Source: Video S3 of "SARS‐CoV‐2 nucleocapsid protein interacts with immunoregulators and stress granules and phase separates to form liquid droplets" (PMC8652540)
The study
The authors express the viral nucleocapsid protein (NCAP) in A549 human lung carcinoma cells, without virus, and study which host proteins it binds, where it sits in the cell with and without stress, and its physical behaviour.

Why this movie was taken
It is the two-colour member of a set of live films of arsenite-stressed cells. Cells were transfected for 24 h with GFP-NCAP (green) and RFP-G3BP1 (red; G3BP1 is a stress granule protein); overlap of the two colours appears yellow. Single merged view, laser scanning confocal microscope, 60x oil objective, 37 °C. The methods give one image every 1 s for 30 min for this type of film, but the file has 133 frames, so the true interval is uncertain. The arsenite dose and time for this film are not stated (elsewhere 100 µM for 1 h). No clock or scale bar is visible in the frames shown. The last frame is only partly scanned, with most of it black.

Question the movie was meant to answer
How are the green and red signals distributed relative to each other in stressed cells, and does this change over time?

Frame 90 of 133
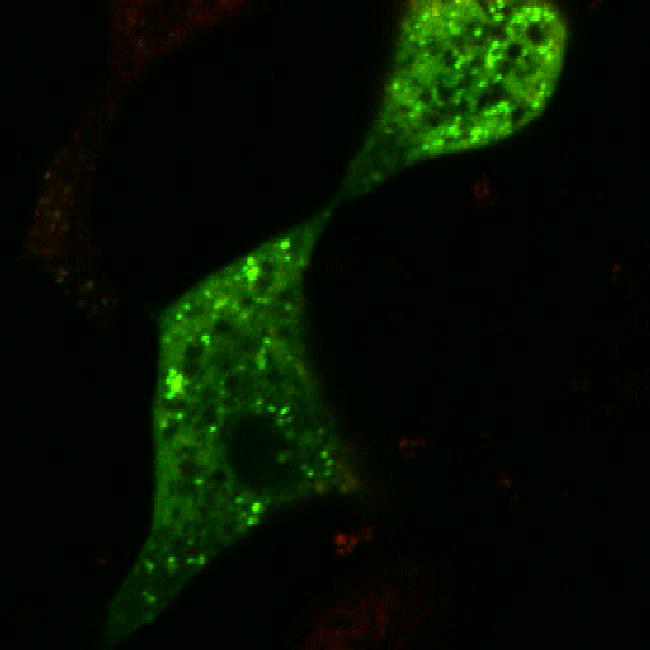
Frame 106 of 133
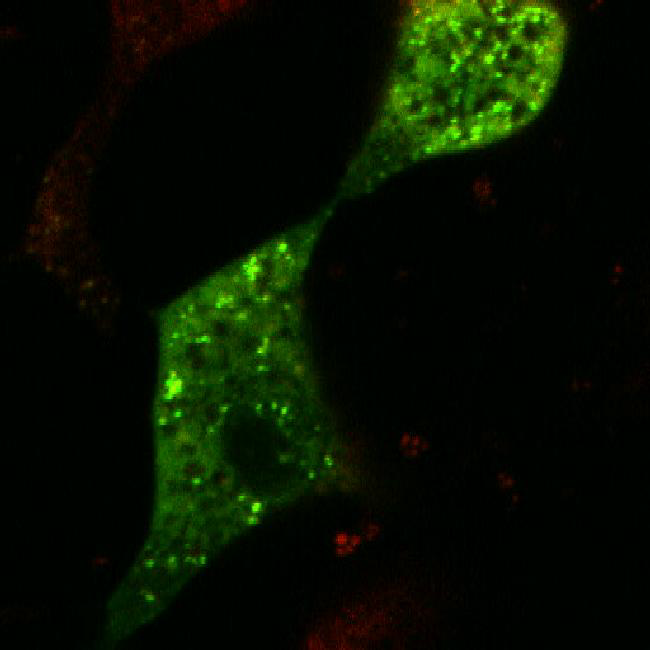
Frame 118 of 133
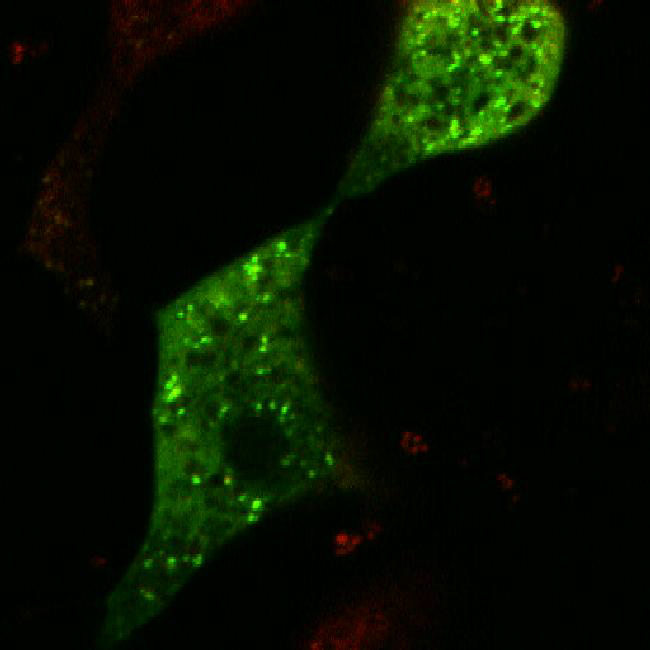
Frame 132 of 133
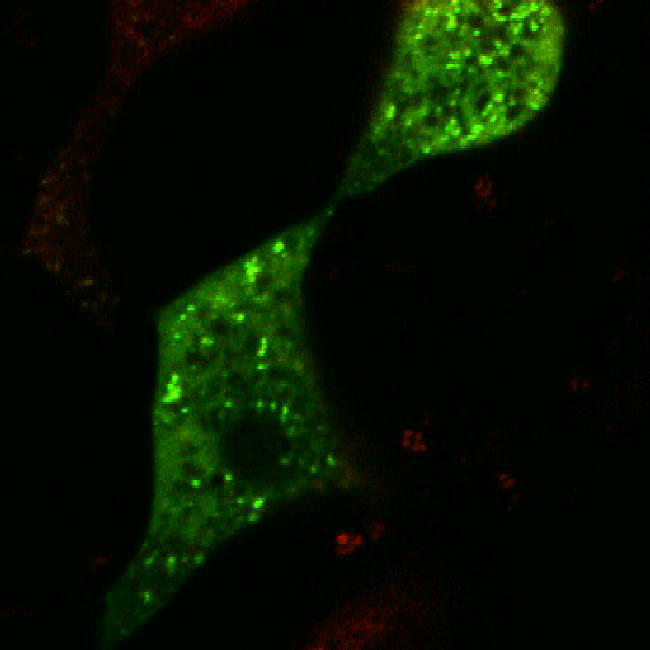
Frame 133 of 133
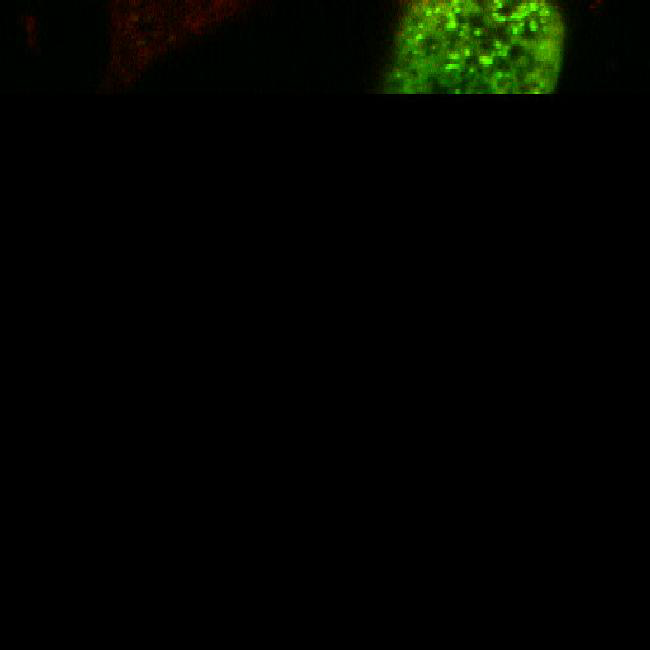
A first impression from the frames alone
A G3BP1-dominated spot appears before NCAP rises in the same place. Seen: a tinted void (about frames 102 to 110) is followed by a sharp G3BP1-dominated spot at its edge, which then gains NCAP until NCAP is prominent. The rise in NCAP while the G3BP1 channel is dipping cannot come from the shared intensity steps. Inference: this could be a new granule in which G3BP1 arrives first and NCAP joins, perhaps on an organelle surface. That would be the only candidate in the central cell for ordered assembly, since most foci predate frame 1. Established elsewhere: stress granules can form on damaged endolysosomes. A single event may equally be a granule moving into focus, with the two channels sampling slightly different depths.

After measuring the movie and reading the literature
One granule shows red before green; cause unresolved
One granule beside the nucleus really does appear in the host-protein (G3BP1) colour a few frames before the viral-protein (NCAP) colour, but only 2 of 23 comparable new granules in that cell do so, and a granule drifting into focus is a likelier cause than ordered assembly, although this single-plane film cannot prove either.

The decisive tests, a z-stack and a bead check of channel offset, cannot be run on this single-plane film, and a focus prediction I could run gave no support. The cause below is therefore a judgement about one event.

Stressed A549 cells carry granules containing viral nucleocapsid protein (green) and G3BP1 (red). The first reader saw a red spot appear near the nucleus and turn green later, and suggested that G3BP1 arrives first.

The order is real at this one spot. Videos S1 and S2 are single-colour exports of the same film, so spill can be excluded. With the shared red steps removed, red is at about half its final amount in frames 95-111, while green is at only 15-20%; half-rise is frame 111 for red and 115 for green. The 'tinted void' is not supported: the void is no redder than its surroundings, and the red blur lies on its rim from about frame 95-97.

It is not a rule. The detector that recovers this spot finds 2 of 23 new central foci red-first by three frames or more and 6 green-first; in the upper cell 8 and 9 of 38.

Why did red come first here? I favour a granule moving into focus, at about 55%. The red image narrows from 4-5 to 2.8 px by frame 109 with no significant gain in total red through frame 111 (p 0.36), and blurred foci tend to be redder (rho 0.26, or 0.22 allowing for brightness, positive in 13 of 14 frames). A red-rich haze lies at the cell corner. Channel offsets in depth are a known confocal problem, but none was measured here.

Several results count against me. Three other new foci that sharpened were not red-first (lags -7, 0, 0), and sharpening did not predict lag in 20 fitted births. Red and green widths are nearly equal (3.06 and 2.96 px). Red nearly doubles after frame 111 at almost constant width, so blur alone is insufficient. Birth and loss lags are uncorrelated. Ordered assembly at this granule keeps about 25%, and fusion about 12%.

The paper reports dynamic, occasionally fusing, colocalised granules, and NCAP entering G3BP1-made granules; the figures opened are end-point images or droplets in vitro. The nearest paper opened, PMC7817956, already shows N entering G3BP1 granules after arsenite, without an order of arrival in the passages read. What is left as new is one unexplained four-frame lead at one granule. S1-S3 are one field, so it has not been repeated.

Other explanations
1. Ordered assembly, G3BP1 first then NCAP: about 25% for this event. For: early green is 15-20% of final while early red is 50%; the paper says NCAP enters G3BP1-made granules and may not nucleate them. Against: no significant red accumulation before frame 111; not a rule, since 2 of 23 new central foci are red-first by >=3 frames and 6 green-first. 
2. Fusion or exchange with a NCAP-rich neighbour: about 12%. For: a small green lobe above the spot at frames 112-118 is gone later; fusion is reported. Against: the lobe looks too dim to supply most of the green (visual judgement, not measured). 
3. Gain step, display or codec: about 5%. The order survives normalisation and the single-colour exports. 
4. Granule on a damaged organelle: about 3%. The void has no red excess and no organelle marker was imaged; arsenite did not trigger endomembrane damage in the macrophages of PMC10686833.

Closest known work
Nearest: PMC7817956 (opened): arsenite-treated HeLa cells, GFP-N condenses into G3BP1 granules, with live fusion; same proteins and stress, but no two-colour order of arrival in the passages read. PMC8983322 (opened): N incorporates into arsenite granules in infected and transfected cells; end-point images and FRAP. PMC7820290 (opened): N condensates recruit G3BP1, no live sequence in the passages read. PMC10686833 (opened): G3BP1 granules form at damaged endolysosomes and precede galectin-3; different trigger. PMC8703134 (opened): axial chromatic shift between confocal channels exceeds lateral; different lenses and deep samples, so only general support. PMC11044841, PMC8147577, PMC9215227, PMC8368218: search results only, not opened. Left as new: one unexplained 4-frame red lead at one granule, not a finding about assembly.

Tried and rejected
Colour spill: rejected using S1/S2. Red gain step as sole cause: rejected; blur predates the step. Lateral misregistration: 0.5-0.9 px in y, too small. Two bright stationary neighbours show no matching red-then-green rise; dimmer ones fluctuate. Event survey (redone on S1/S2) recovers this spot (lag 4) and finds no consistent order: central births red-first 6, tied 5, green-first 12 (p 0.06); upper 17, 7, 14 (p 0.67). Merged-file upper-cell births leaned green-first (p 0.02), not reproduced in S1/S2. Tests that failed to support focus: birth/loss symmetry, sharpening against lag and equal channel widths. Only 20 of 61 births could be width-fitted, so that test is weak. In the edge profiles of a check red does not extend beyond green at the straight edges. Green Gaussian fits before frame 111 hit bounds and were replaced by template and aperture values.

